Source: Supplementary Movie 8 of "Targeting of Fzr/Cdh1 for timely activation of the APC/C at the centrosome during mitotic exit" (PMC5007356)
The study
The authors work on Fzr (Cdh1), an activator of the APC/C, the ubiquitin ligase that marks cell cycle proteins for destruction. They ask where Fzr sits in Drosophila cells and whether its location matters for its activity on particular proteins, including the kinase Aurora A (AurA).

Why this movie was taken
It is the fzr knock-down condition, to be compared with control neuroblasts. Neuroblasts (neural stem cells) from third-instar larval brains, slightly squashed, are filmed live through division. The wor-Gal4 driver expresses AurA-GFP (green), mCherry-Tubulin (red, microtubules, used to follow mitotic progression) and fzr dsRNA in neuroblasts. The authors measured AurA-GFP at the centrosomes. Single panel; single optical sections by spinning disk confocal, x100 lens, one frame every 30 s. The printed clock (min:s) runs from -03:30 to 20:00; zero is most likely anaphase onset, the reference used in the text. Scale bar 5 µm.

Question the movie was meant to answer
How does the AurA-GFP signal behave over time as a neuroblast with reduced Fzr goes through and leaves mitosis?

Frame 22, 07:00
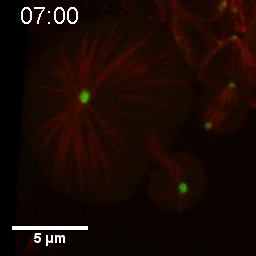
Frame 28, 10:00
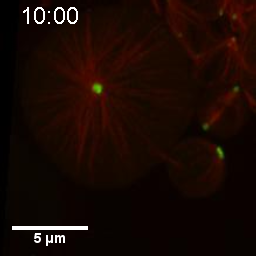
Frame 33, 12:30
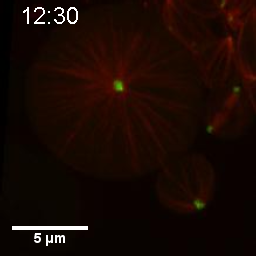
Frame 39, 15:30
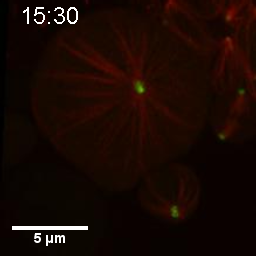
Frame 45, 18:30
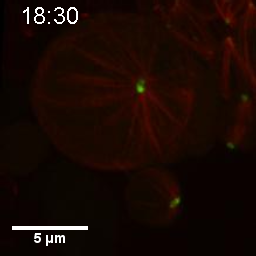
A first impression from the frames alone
Two daughters retain AurA, but only the neuroblast keeps a strong aster. Seen: between about 08:30 and 11:00 the ganglion mother cell (GMC) centrosome carries a bright AurA plaque but shows only a few microtubules curving along the cell edge. At the same times its sister centrosome anchors a dense aster that fills the neuroblast. From 11:30 the GMC grows a thin fan again without an obvious gain in AurA. Established: neuroblast centrosomes are normally asymmetric in interphase, and the neuroblast-retained one keeps pericentriolar material. Inference: retained AurA alone does not set aster size. A second factor that differs between the daughters (Polo, Cnn, Spd2, active gamma-tubulin, or AurA activation) may survive only in the neuroblast. This qualifies the simple reading that undegraded AurA keeps the aster alive.

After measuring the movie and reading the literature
Smaller daughter's centrosome keeps a weaker aster
After a fly neural stem cell divides, the small daughter's centrosome keeps about 60% as much Aurora A kinase as the stem cell's and an even smaller share of the microtubules, but a control cell shows the same imbalance, the cause is untested, and unequal centrosomes are already known in these cells.

What could not be tested comes first: the movies hold one cell each, one optical plane, and no marker for Polo, Cnn, gamma-tubulin or active AurA. The cause of the asymmetry therefore stays open.

When a fly neuroblast divides, the large daughter remains a stem cell and the small one is a GMC. In this fzr knock-down cell the neuroblast centrosome holds a large aster, while the GMC centrosome, still bright with AurA-GFP, has a few fibres along the cell edge. The same picture is seen in 4 of 4 cells that could be judged, including the control before its AurA is lost. It is thus not an effect of losing Fzr.

Two parts of the first reading need correction. The daughters do not keep equal AurA: the GMC holds 0.60-0.65 of the neuroblast amount throughout mitotic exit. And the GMC fan does not clearly regrow at 11:30: local tubulin excess is 9.8, 10.3 and 11.6 in successive windows, while the centrosome moves round the rim and brings straight fibres into the section.

Does AurA amount predict aster size? I first thought so, because in the fzr cell tubulin per AurA looked similar in the two daughters (1.37±0.41 and 1.69±0.35). A further test changed this. With rim positions of the same GMC as control, GMC tubulin per AurA is 0.64-0.68 of the neuroblast's at 08:30-14:00 in the fzr cell, rising to 0.97 later, and only 0.05-0.34 in the AurA-delta-Ab cell from 06:30 to 16:00. The control points the same way, but its fits are displaced by debris. Against this, a percentile baseline puts the fzr GMC at or above its AurA share.

So the narrow statement, that retained AurA alone does not set the aster, is favoured in 2 of 2 stabilised-AurA cells measured this way. The wider statement, that a second factor survives only in the neuroblast, is untested. Geometry competes: the GMC is about 1.9 µm in radius against 5-6.4 µm, and its centrosome lies at the cortex, so fibres must be short and easily leave the plane.

Fig. 6c prints what appears to be this cell with both daughters in view, but the paper plots only the apical centrosome; Supp. Figs 9 and 13 do not address it. Unequal sibling centrosomes in neuroblasts are established, and the same laboratory found that Fzr RNAi also raises Spd2 and Polo in cultured cells. I judge this a modest new case of a known asymmetry.

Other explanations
(a) A second factor kept only in NB (Polo, Cnn, Spd2, gamma-tubulin, AurA activation): about 45% as a real contributor. For: tubulin per AurA is lower in the GMC in AurA-delta-Ab and, less so, in fzr knock-down; known Polo/Cnb/Plp asymmetry. Against: no such marker is in these movies, and in the fzr cell the deficit shrinks to 0.97 by 14:30-16:00.
(b) Geometry or focus alone: about 40% that it suffices. For: tiny cell, rim position, a moving centrosome, one plane. Against: the AurA-delta-Ab gap is large and lasts through 16:00.
(c) Less soluble tubulin in the GMC: weak. Median red 24-26 in GMC and 27-30 in NB at 08:30-11:00, though blur and cell thickness confound this.
(d) AurA amount alone: about 10%; the proportionality test failed in AurA-delta-Ab.
(e) Bleaching, saturation or repeated frames: unlikely. No repeated frame was flagged in the part of the list returned, and spot peaks in the main movie are below 200.

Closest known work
Nearest: PMC7433902 (opened). NB centrosomes differ in Polo, Cnb and Plp; one stays an active microtubule organiser, its sibling sheds activity. Same: activity differs between sibling centrosomes. Differs: interphase centrosomes in one NB, not GMC against NB after fzr loss, no AurA per aster.
PMC4554919 (opened): apical and basal NB centrosomes nucleate astral microtubules unequally. Same direction; differs: ER study, no AurA.
PMC10074082 (opened): follow-up; Fzr RNAi raises Spd2, Polo, AurA and Asl in cultured cells, and excess Spd2 inactivates the NB interphase centrosome. Differs: no GMC aster measure.
PMC6162459 (opened, review): unequal PCM and MTOC activity of NB centrosomes.
PMC11804907 (abstract only): parallel Polo/Cnn and AurA/TACC scaffolds.
Left as new: only that stabilised AurA in the GMC goes with disproportionately few microtubules, in one fzr and one AurA-delta-Ab cell.

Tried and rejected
My earlier claim that tubulin scales with AurA in both daughters is withdrawn after a check. A 10th-percentile annulus baseline was set aside because the dense NB aster lifts its own baseline; by it, fzr GMC/NB tubulin is 0.78-1.02 at 08:30-11:00, AurA-delta-Ab 0.33-0.67 (03:30-14:00), Spd2-DK 0.39-0.67 apart from 0.93 in the widest ring at 03:30-05:00, control 0.47-0.98 (03:30-07:30). Angular peak counts (GMC 2.3, 2.3, 3.0; NB 4.0, 3.8, 3.9) are too coarse. Control GMC rim values after about 06:30 and the fzr 04:00-06:00 value are unreliable (displaced fits, spindle remnant). Spd2-WT tracking failed. Spd2-DK red includes RFP-Spd2, and its rim control was not run.

